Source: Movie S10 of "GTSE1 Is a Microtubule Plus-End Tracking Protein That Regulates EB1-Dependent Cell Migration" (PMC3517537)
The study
The authors ask where GTSE1 sits relative to microtubules, in living cells and in cell-free assays, whether this changes with cell-cycle stage, and what GTSE1 does in cells.

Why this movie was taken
It is the interphase condition of a cell-free assay that also includes mitotic extract. There are no cells in view. Stabilised microtubule pieces (GMPCPP seeds) are held in a flow chamber, and Xenopus egg extract driven into interphase with calcium and cycloheximide is flowed over them, with purified full-length human GTSE1-GFP added. Cytochalasin D, an actin inhibitor, is in the extract. Imaging is by TIRF microscopy, which shows only a thin layer near the glass, at 20 °C. Single greyscale panel; the channel is not labelled but is presumably GFP, so brightness would report GTSE1-GFP. The frame interval is not stated and no clock is printed; the methods say handling and imaging must be done within 3 minutes of adding extract. Scale bar 10 µm.

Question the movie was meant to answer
In interphase extract, does GTSE1-GFP associate with microtubules, and if so where along them and how does its distribution change over time?

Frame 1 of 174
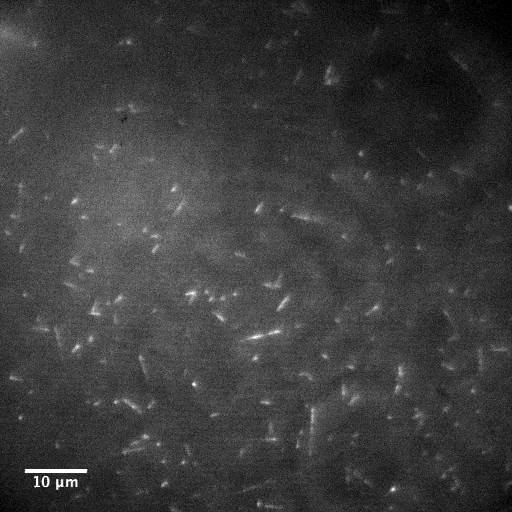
GTSE1-GFP is already on microtubules, or on the seeds they grow from. If the signal is GFP, as presumed, it picks out rods about 2–3 µm long, the size expected of GMPCPP seeds, over a haze of protein that is probably unbound. GMPCPP hydrolyses very slowly, so the seeds resist disassembly and act as templates: tubulin from the egg extract adds to their ends, hydrolyses its GTP and makes dynamic extensions that can grow or suddenly shrink. The extract also supplies EB1, which recognises the nucleotide state of freshly added tubulin and recruits partner proteins to growing plus ends. Calcium and cycloheximide hold it in interphase, with cyclin B low and Cdk1 largely inactive, while cytochalasin D keeps actin from contracting the extract.

The test is whether GTSE1 coats the whole lattice, stays on the seeds or rides the growing tips. A few filaments reach 6–8 µm with uneven signal along them, which could mean extensions have begun, or that seeds overlap or lie end to end. The small spots could be tip-bound GTSE1, short seeds or aggregates. A single frame cannot separate these; spots that advance steadily away from seeds would point to tip tracking.

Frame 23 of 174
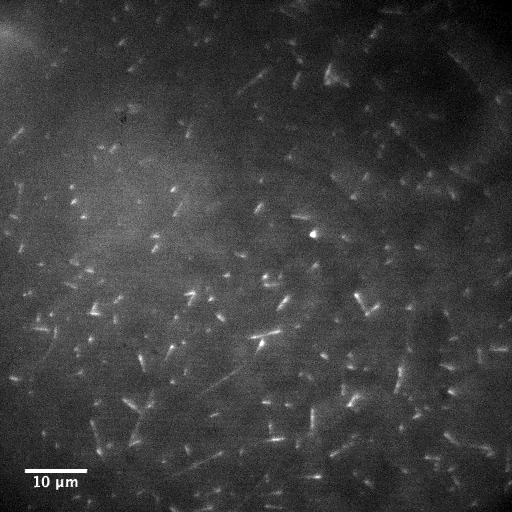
GTSE1-GFP is already following growing microtubule ends, while a largely fixed set of seeds keeps its signal. In the clearest case, a bright spot starts below the long central rod and climbs about 6 µm toward it at a steady 0.45–0.5 µm per frame. Polymerisation explains that better than aggregate drift. Many short rods are unchanged, as expected for anchored GMPCPP lattice.

A separate spot just below the long rod gains a thin filament that lengthens away from it, from under 3 µm to nearly 10 µm in about six frames. That is far faster than the tip advances and has no bright leading end, so much of this filament probably settled into the TIRF layer.

One of the first frame's long filaments reached about 15 µm, then faded back to a stub of 3–4 µm over several frames. Another bright end meanwhile moved about 6 µm along it toward the stub, so more than one microtubule probably lies there. Catastrophe and loss of the GDP lattice down to a seed would explain the fading, but so would swinging out of the thin TIRF layer. Moving ends weaken uniform lattice coating; EB1-dependent tracking is probable but unseen.

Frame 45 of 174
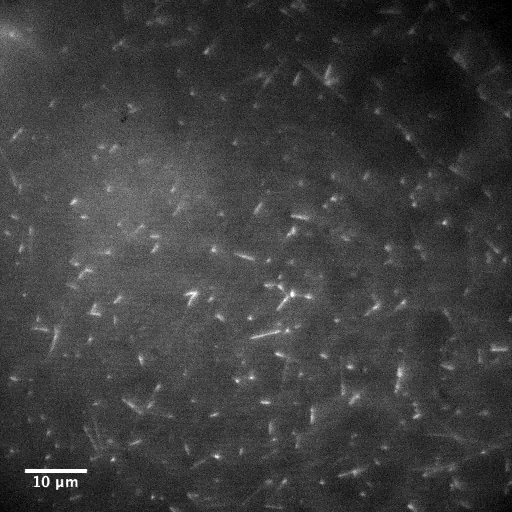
GTSE1-GFP behaves like a plus-end tracker, because several spots advance in step with growing microtubules. Left of the central long rod, a bright tip with its dimmer tail trailing behind moved 6–7 µm in a steady direction at about 0.5 µm per frame. It then reached the V-shaped pair of seeds, where it could no longer be picked out. The tip that had climbed to the long rod crossed it and went about 2 µm beyond before it was lost, so a rod in its path did not stop it. Later, spots appear at and then beyond the upper end of the short rod just above the long one, consistent with tips leaving that seed. The tails suggest GTSE1 is densest on recently added tubulin and sparser on older lattice, as in EB1 comets, though EB1 is not imaged here.

The star-like figure at that short rod is probably crossing microtubules, not branching.

Growth remains transient: several thin filaments have vanished while the long rod and V-shaped seeds persist, through catastrophe or movement out of the TIRF layer.

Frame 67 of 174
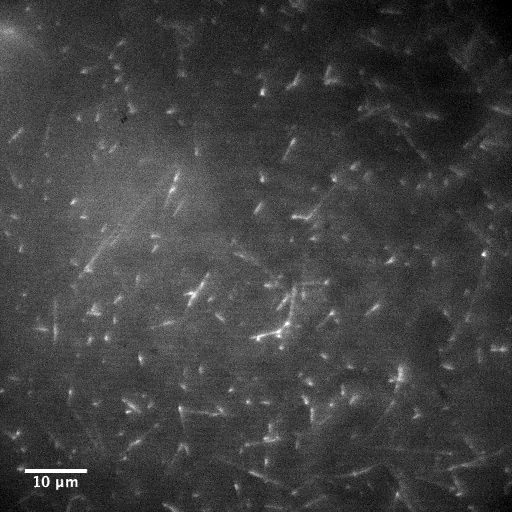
GTSE1-GFP is riding a growing microtubule end in one clear, well-followed case. The bright hub of the star-like figure moved off down toward the long rod at a fairly steady pace, covering about 8 µm with a straight filament lengthening behind it. So the star's hub was largely a passing tip, not only a crossing point. Steady advance with a trailing filament fits plus-end growth, and aggregate drift would not produce it.

The new lattice behind the tip keeps a weaker signal, and at times the tip hardly outshines it. GTSE1 therefore seems enriched at tips rather than confined to them, though depth in the TIRF layer could alter brightness.

That filament now curves into the long rod's end, perhaps pulled by motors, crosslinkers or flow.

The V-shaped seeds grew an extension down and left, which then faded to a fragment, from shrinkage or loss of focus. A thin filament now extends from the short rod above, and another about 20 µm long lies to the upper left.

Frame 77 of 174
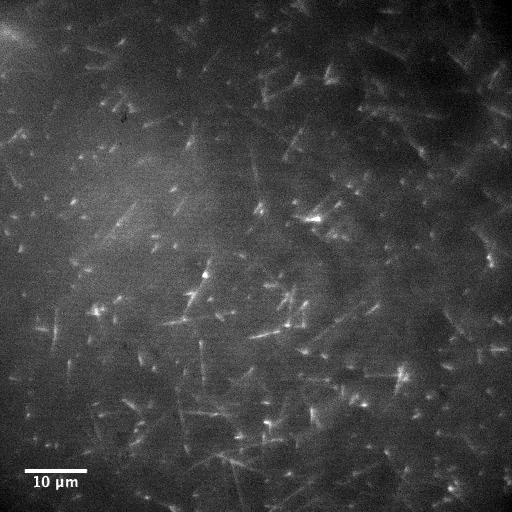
GTSE1-GFP is still tracking growing ends. The clearest new case starts below the V-shaped seeds, where a spot advances upward by about 5 µm at a fairly steady pace and leaves a straight, dimmer filament behind it. Just below the V, two ends begin moving rightward at nearly the same time, one from a fixed rod and one from its neighbour, each by about 1–2 µm at roughly 0.35 µm per frame. The faint filament joining the two rods lights up over several micrometres within one to three frames. That is too fast for growth at the rate of these tips, so it probably settled into the TIRF layer.

Not every bright spot is a tip. The very bright one that appears on the V's extension then stays put while thin filament continues beyond it. It is probably an aggregate or a piece of material that landed on the lattice.

Filaments are lost in parallel. The curved filament breaks up or leaves the thin imaging layer early, yet the long rod it met remains, consistent with a stable seed. The long upper-left filament is also reduced to a fragment, by shrinkage or loss from the layer.

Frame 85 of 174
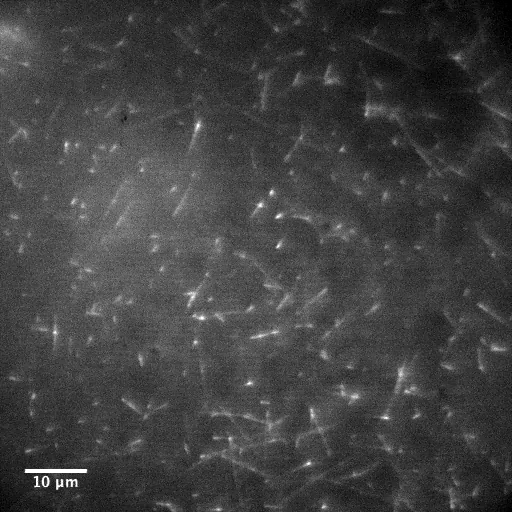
GTSE1-GFP is tracking several growing ends at once, and they advance at similar rates, roughly 0.3–0.5 µm per frame. That agreement fits polymerisation from one shared tubulin pool better than random drift. Below the V-shaped seeds, the right end of the faint filament gains about 3 µm behind a bright end spot. A second bright end near the filament's left advances in parallel at the same pace. A spot leaves the right end of the long rod, while another advances upward beyond the V's stationary one. In the upper left-centre, a bright tip with a fading tail moves about 3 µm, the comet-like pattern expected of an EB1-dependent tracker, though EB1 remains unseen.

Loss is more abrupt: about 4 µm at the left of that same filament, including a rod that had looked fixed, disappears within one or two frames. The bright end immediately ahead of it keeps advancing, so catastrophe at that end cannot be the cause. Shortening from behind, severing, or lifting out of the TIRF layer would fit better.

The V and long rod persist. The V's stationary spot dims in place, still fitting trapped material rather than a tip.

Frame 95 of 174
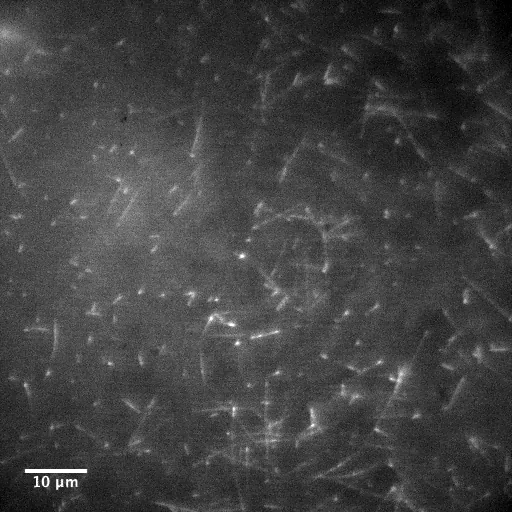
GTSE1-GFP keeps advancing with growing ends, while older extensions are lost and the long rod stays put. The clearest case is the spot below the V-shaped seeds. It moves upward by about 5 µm at close to 0.5 µm per frame, similar to earlier tips, and its dimmer filament bends toward a neighbouring seed. From around that seed, a second bright end moves rightward by about 2 µm. Another tip advances down from the central arc, so the ring-like shape probably consists of several overlapping filaments.

Tip enrichment is not constant. In the upper left-centre, the comet's bright end has faded while its filament remains, about 8 µm long. Growth may have paused, removing the fresh lattice that EB1 would recognise, or the tip may have risen out of the TIRF layer.

The V's upper extension disappears over about two frames, leaving the short seeds. That is much faster than the growth seen here and fits catastrophe, although loss of focus remains possible.

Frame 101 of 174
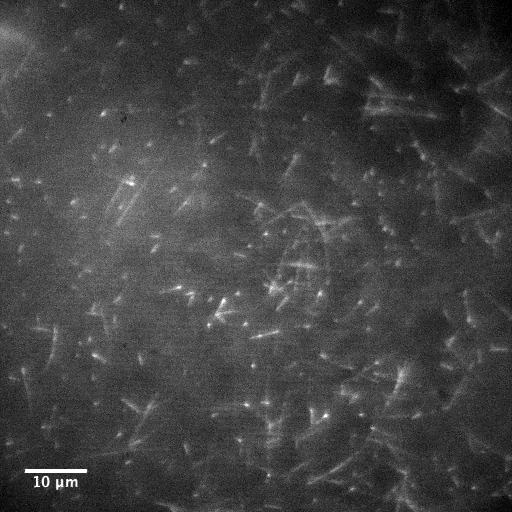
GTSE1-GFP is riding many growing ends at one common speed, the strongest sign so far that its spots report polymerisation. Two spots below the V-shaped seeds move upward in parallel, each by about 3 µm, and another on the left side of the central arc moves a similar distance rightward. All three cover close to 0.5 µm per frame. Their different headings argue against bulk flow and suggest each follows its own microtubule, although several filaments are too faint to see. To the V's left, a bright end with a dimmer tail also advances rightward.

The tip that had been climbing from below the V passes the seed just below and right of it and continues upward at the same pace, now showing as a short arm above that seed. The curved filament that lay behind it, about 10 µm long, meanwhile disappears over roughly two frames, leaving a lower fragment briefly. Catastrophe at the advancing tip would not explain lattice lost from behind it. Shortening from the other end, severing or leaving the TIRF layer remain possible. The earlier 8 µm comet filament also fades away.

A horizontal 5 µm filament inside the arc becomes bright too quickly for this growth rate, so it probably settled into the TIRF layer.

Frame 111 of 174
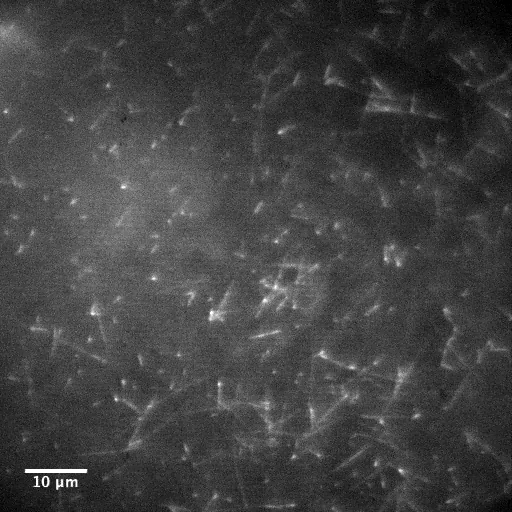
GTSE1-GFP keeps marking the leading ends of growing microtubules. In the clearest case, below and left of the long rod, a bright end moves upward by about 4 µm at roughly 0.5 µm per frame and leaves a straight, dimmer filament behind it. That matches earlier tips and again fits enrichment on recently added tubulin.

The arm rising from the seed just below and right of the V lengthens from about 3 to 7–8 µm at a similar rate. Its end is bright at first, then dims while the arm still extends. A faded tip therefore need not mean growth has paused; GTSE1 or EB1 occupancy may vary, or the tip may lie higher in the TIRF layer. Towards the end the outer part of the arm fades too. In the central cluster, another bright end advances diagonally to the right end of the horizontal filament, then dims.

Turnover continues: the large central arc and most of the paired upper-left filaments disappear, through catastrophe or loss of focus. The long rod is unchanged, as expected of a stable seed.

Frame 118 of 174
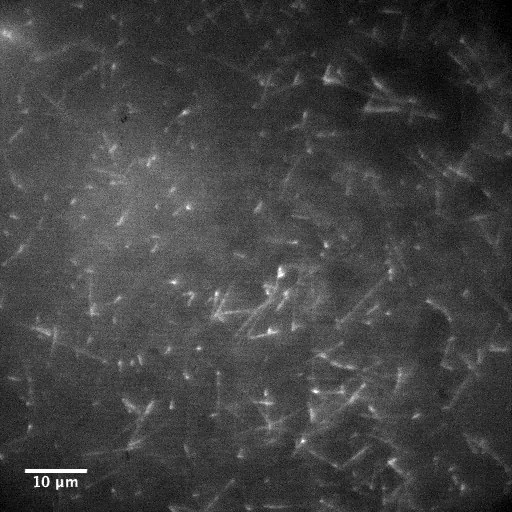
GTSE1-GFP-marked filaments continue to grow from several sites, and the new lattice is plainly visible behind some tips. The seed just below and right of the V sends a filament rightward, lengthening from a stub of under 2 µm to about 6 µm. From the central cluster, thin, nearly parallel filaments extend down and left by 4–5 µm toward the long rod's left end, while another end on the cluster's right moves downward about 3 µm. A bright end with a short tail left of the V advances rightward by 2–3 µm. Rates remain near 0.5 µm per frame despite different headings, again favouring polymerisation over flow.

Not every end keeps pace: the upward tip below and left of the rod gains only about 2 µm and dims, consistent with slowing or a pause. In the cluster, one bright spot advances down and right by nearly 2 µm, as a growing end would, while a second at the cluster's top barely moves and may be a stalled tip or trapped material.

The horizontal filament at the cluster's top fades, reappears and dims again, probably moving through the TIRF layer. Disappearance alone therefore does not prove catastrophe. The long rod's new bright spot is too recent to interpret.

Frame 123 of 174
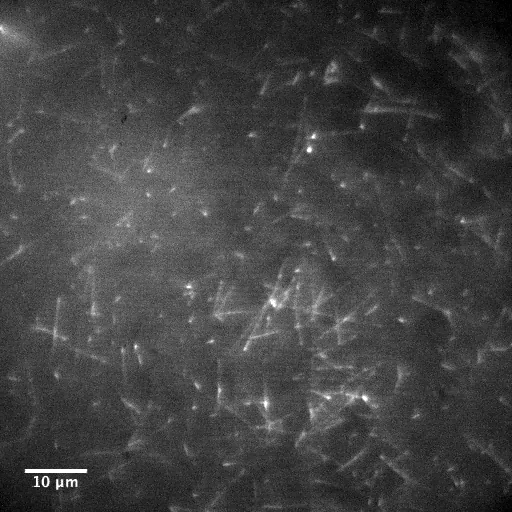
GTSE1-GFP keeps marking growing ends, now along filaments whose new lattice can be seen. An end from the central cluster brightens as it passes the long rod's left end, then continues down and left by 1.5–2 µm. To the right of the rod, another end moves downward by nearly 3 µm and dims while its filament stays visible. At the seed just below and right of the V, a second upward arm gains about 2 µm beside the first, but the rightward filament no longer lengthens, consistent with a pause. Rates stay near 0.5 µm per frame, so neighbouring microtubules are at different phases of dynamic instability.

The bright spot inside the cluster intensifies as it advances another 2–3 µm down and right, which fits a growing end. The long rod's new spot vanishes after one frame, so it was probably transient material rather than a tip. At the foot of the upright filament below and left of the rod, a fresh bright end starts upward.

Old lattice is still being lost: the long diagonal right of the cluster shortens and fades, and the diagonal below it breaks down to a stub, by catastrophe or loss of focus. Near the upper centre, a long curved filament appears too fast for growth and probably settled into the TIRF layer.

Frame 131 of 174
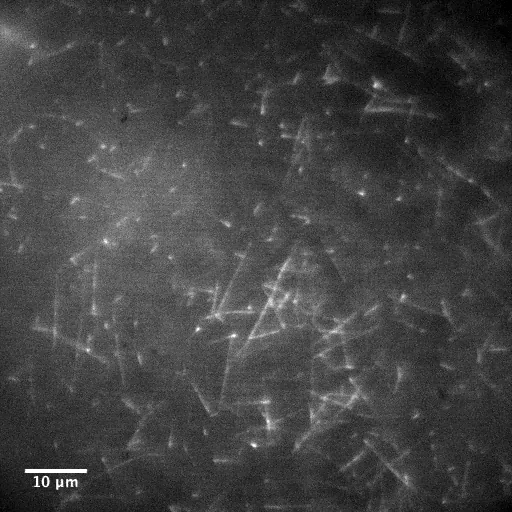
GTSE1-GFP follows newly growing ends, then fades from some while their dimmer lattice remains, consistent with a short-lived binding site at the tip. In the clearest case, a bright end well below the V-shaped seeds advances down and right by about 5 µm, at 0.6 µm per frame, and dims near the end of its run. A straight filament, now about 6 µm long, trails behind it.

The cluster's bright end keeps moving, by about 4 µm toward the long rod's right end at roughly 0.5 µm per frame, then dims, leaving a filament.

Growth is uneven. The cluster's long diagonal passes the rod's left end by about 2 µm more, then fades without clear further progress. Below and left of the rod, the upright filament reaches about 12 µm, and a bright end heading rightward crosses its top. A second bright end climbs nearly 4 µm along the lower part of the same line while the filament above it stays visible, so two microtubules probably run side by side there.

The arm above the seed just below and right of the V now spans about 12 µm, more than steady growth predicts, so part of it probably settled into the TIRF layer.

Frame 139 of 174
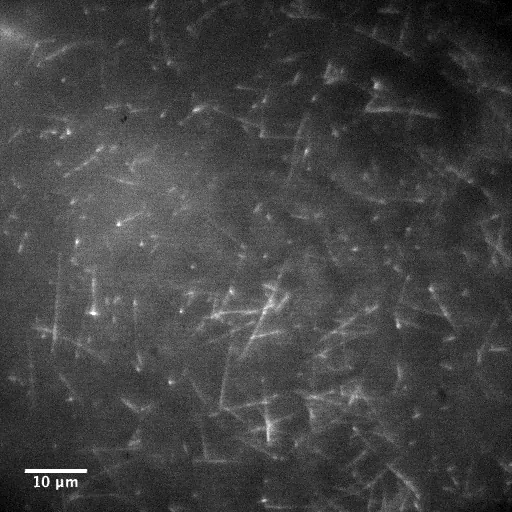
GTSE1-GFP still sits at growing ends, and neighbouring microtubules share paths closely enough to imitate regrowth. The upright filament below and left of the long rod shortens or fades at its upper end. The bright end that was already climbing partway along it continues by about 4 µm, near 0.5 µm per frame, then dims as the filament persists. Because it was under way before the upper part went, it is better explained as a second microtubule beside the first than as rescue after catastrophe. At the seed just below and right of the V, the upward arm likewise fades, and a new bright end advances about 2 µm from near the seed.

Two further ends move downward: one left of that upright filament by about 4 µm, trailing visible lattice, the other along the bright rod to its right by about 2 µm. The rod's end is brightest early in its run, so tip occupancy again varies during growth.

Meanwhile the cluster's long diagonal loses signal in its upper part, and thin filaments to its right fade, by shrinkage or movement out of the TIRF layer.

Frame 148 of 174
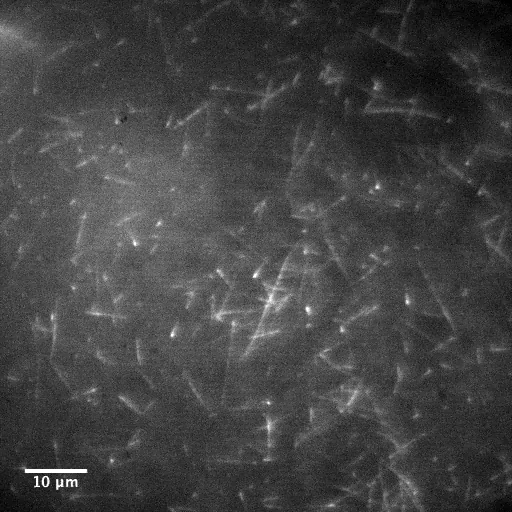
GTSE1-GFP keeps marking growing ends on differently oriented microtubules. Beside the central crossing filaments, one bright end advances up and left by nearly 4 µm with a short tail. Another moves down and left by about 3 µm, and a third rises by 2–3 µm. All keep to roughly 0.4–0.5 µm per frame. The bright rod below the cluster lengthens downward by about 3 µm more. The bright spot partway along it flares and dims without moving, so it is probably trapped material or a crossing, not a tip.

A useful contrast lies to the cluster's upper left, where a filament loses its bright end while its dim lattice stays and the end gains little. That fits GTSE1 leaving when growth pauses, although depth changes could mimic it.

The long upright filament at the far left loses 7 µm or more from its upper end within one or two frames. It had dimmed and come back shortly before, so leaving the TIRF layer is at least as likely as catastrophe. A bright end had already reached it from the rod on its left before the loss, and climbs nearly 2 µm beside it; this is probably a separate microtubule growing, not the lost one regrowing.

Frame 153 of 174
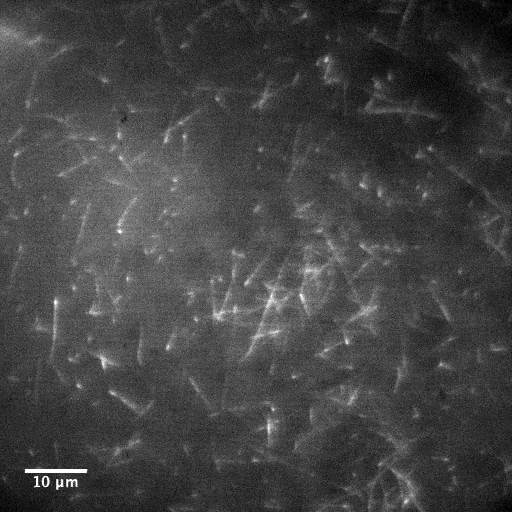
GTSE1-GFP stays on growing ends, and the tips seen beside the central crossing filaments keep going. The down-and-left end gains about 2 µm, and the bright rising end about 2.5 µm. The rising end changes from a compact blob to a dimmer tip with a straight tail. The formerly up-and-left end now moves up and right as its filament swings, so part of its 3–4 µm shift is pivoting rather than polymerisation.

On the far-left upright filament, the bright end climbs another 2.5 µm at about 0.5 µm per frame. A faint line briefly shows again above it along the old filament's path. That favours a second microtubule growing beside one that had lifted out of the TIRF layer, rather than rescue of a shrinking end.

In the long, thin upright filament below the cluster, the bright end also climbs about 2.5 µm while the lattice behind it fades. Catastrophe at that advancing end cannot explain this; the older part probably left the TIRF layer or lost GTSE1, although shortening or severing from behind is possible. The upper part of the cluster's long diagonal also fades, for unclear reasons.

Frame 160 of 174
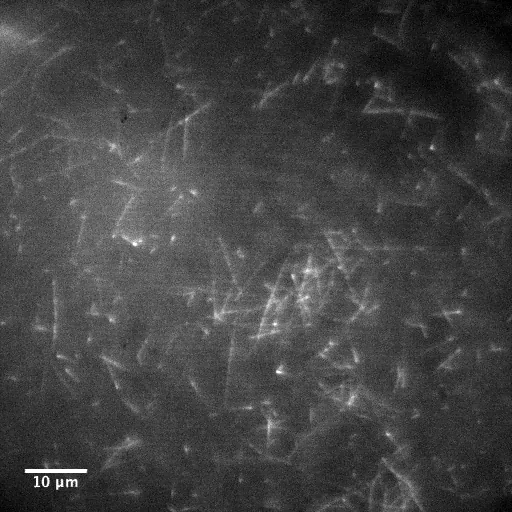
GTSE1-GFP leaves one end as it stalls, but elsewhere dims on ends that keep growing, so its brightness is not a simple readout of growth. The down-and-left end beside the central crossing filaments advances about 2 µm, stops against a neighbouring filament, then loses its bright spot while dim lattice remains, as expected if GTSE1 needs fresh, EB1-recognised tubulin. Left of these, another end grows downward by nearly 3 µm, dimming. In the last frame its filament of 4 µm or more fades along its whole length while the lower end stays in place. That looks like movement toward the edge of the TIRF layer rather than shortening from the tip.

Dimming alone does not mean arrest: the far-left climbing end gains another 3 µm, near 0.5 µm per frame, while its tip fades. The cluster's rising end does likewise. Below the cluster, a spot brightens as it moves left about 2 µm.

The cluster's long diagonal loses about 4 µm from its lower end within a few frames, probably by depolymerisation. The thin upright filament below brightens along some 13 µm, too fast for growth, so it probably settled into the TIRF layer.

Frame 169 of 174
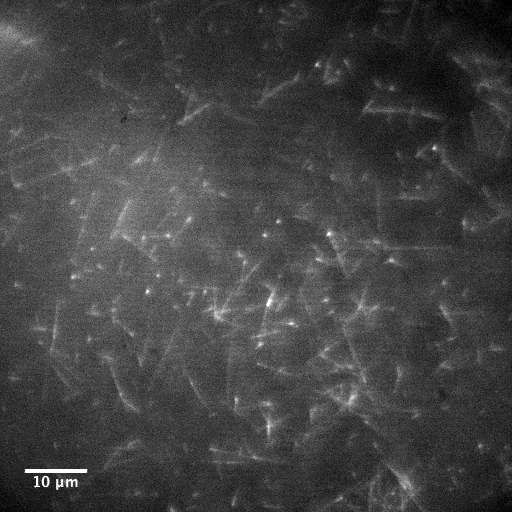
GTSE1-GFP still rides growing ends, but the central crossing filaments are now mostly lost, leaving isolated spots and the more stable rods. The clearest growth-to-loss sequence is just left of that cluster. A filament's upper end climbs about 3.5 µm at roughly 0.5 µm per frame, its tip alternately bright and dim. The filament, some 9 µm long, then disappears within two frames. Its tip was bright when last seen, so GTSE1 need not fade long before catastrophe, although exit from the TIRF layer could also explain the loss.

Opposite headings again favour polymerisation over flow. Right of the cluster an end moves left by nearly 3 µm, while below it another rises by a similar distance at 0.4–0.5 µm per frame. A third advances rightward more slowly, about 0.3 µm per frame, so growth rate is not strictly uniform.

The far-left upright filament, which had kept lengthening at first with a faded tip, then loses about 4 µm from its upper end within about one frame. Shrinkage or loss from the TIRF layer would both fit. The cluster fades over several frames, so asynchronous disassembly and movement out of focus probably both contribute.

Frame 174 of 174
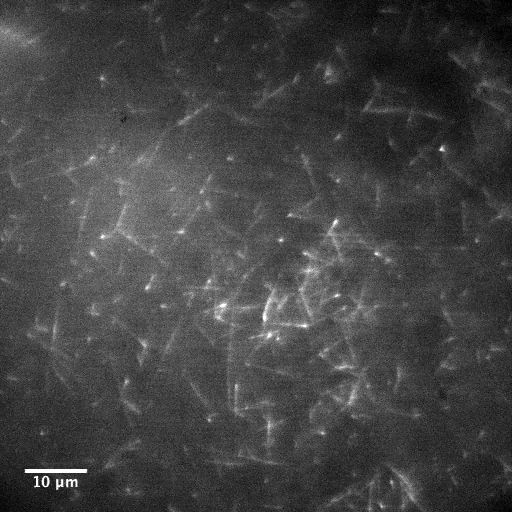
GTSE1-GFP is still riding growing ends as the movie closes. Above the central cluster, a bright end climbs about 2.3 µm up and right, trailing a dimmer tail. Inside the cluster, the rightward end keeps going for about 2.2 µm, now nearer 0.45 µm per frame than the slower pace noted earlier. The upright filament below lengthens by about 2.5 µm, then its tip dims to match the lattice.

At lower left, a filament of about 9 µm linking two rods fades over two or three frames, leaving the lower rod, about 4 µm long. The upper rod dims, shows again for a frame, then disappears, so depth as well as disassembly probably contributes. As this happens a bright end leaves the lower rod and climbs about 2 µm, tilted away from the lost filament's line, so it is more likely a separate growing microtubule than regrowth along the old one. Filaments at the cluster's upper edge brighten too abruptly for growth and probably settled into the TIRF layer.

Overall, interphase GTSE1 is enriched at growing ends and weaker on lattice behind them. EB1-dependent plus-end tracking, permitted by low Cdk1 activity, would explain this, but neither EB1 nor filament polarity is shown.

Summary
In this cell-free system, seeds and other anchored sites support microtubules that grow steadily and are lost abruptly, while GTSE1-GFP (the presumed signal) reports where GTSE1 binds. In frame 1 it marks mostly short, seed-sized rods. Within the first 23 frames bright ends are already moving, one of them climbing about 6 µm toward the long central rod. From then to the end, many ends advance in all directions, most at roughly 0.3–0.5 µm per frame (median about 0.44), as expected if they add tubulin from one shared pool. The pace barely changes through the movie. Losses are much faster: 7 µm or more within one or two frames around frame 147, and about 9 µm within two frames near frame 168. Catastrophe is one likely cause, but some filaments flicker back or vanish behind a tip that keeps growing, so exit from the TIRF layer or loss from the rear must also contribute. Total visible filament rises by about 40% over the first 100 frames, then roughly levels off. EB1-dependent recruitment to fresh tubulin is a probable mechanism, known for other trackers, but is not shown here. The frame interval is unknown.

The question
Yes: GTSE1-GFP associates with microtubules in interphase extract. It is most concentrated at growing ends, weaker and uneven along the lattice behind them, and present on seed-like rods. Its distribution changes as tips advance, dim and vanish. The best evidence is the tip climbing to the long rod before frame 23, the spot followed down toward the rod before frame 67, parallel tips with different headings at frame 101, and trailing lattice at frames 111 and 131. The movie answers clearly for tip enrichment and movement, but only partly overall. Seeds and tubulin are not separately labelled, so plus-end identity is inferred, and EB1 is not imaged. This movie alone cannot show a cell-cycle difference. In the study's companion movies, mitotic extract shows only sparse, stationary GTSE1 spots, and adding cyclin B to interphase extract almost abolishes moving ends, while EB1-GFP still tracks ends under that condition. With purified tubulin and no extract, GTSE1-GFP coats seeds and faintly marks extensions without obvious tip spots, so its seed signal need not come through EB1. EB1 itself also prefers GMPCPP lattice to GDP lattice [PMC2761489].

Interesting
1. GTSE1 dims at some tips while they keep growing (frames 111, 160). Binding sites or available EB1 may fluctuate, or the tip may rise in the TIRF layer. The dimming is well supported; its cause is not. Two-colour imaging with EB1 and labelled tubulin would separate these.

2. Lattice sometimes disappears behind a tip that goes on advancing (frames 80, 98, 153). Catastrophe at that tip cannot explain this. The older part may lift out of the TIRF layer, lose GTSE1, be severed, or shorten from its other end. The pattern is well supported, its cause is not; labelled tubulin imaged at greater depth would separate these. Some apparent regrowth (frames 139, 153) is instead a second tip, already moving before the first filament was lost, running along nearly the same path.

3. Crossing filaments accumulate around the long rod, mainly during the first 100 frames, some too far from obvious seeds to trace. Continued growth from seeds, new nucleation, crosslinking or filaments settling from above could explain this. Confidence in the cause is low. Seed-free controls, motor inhibition and imaging at greater depth would discriminate.

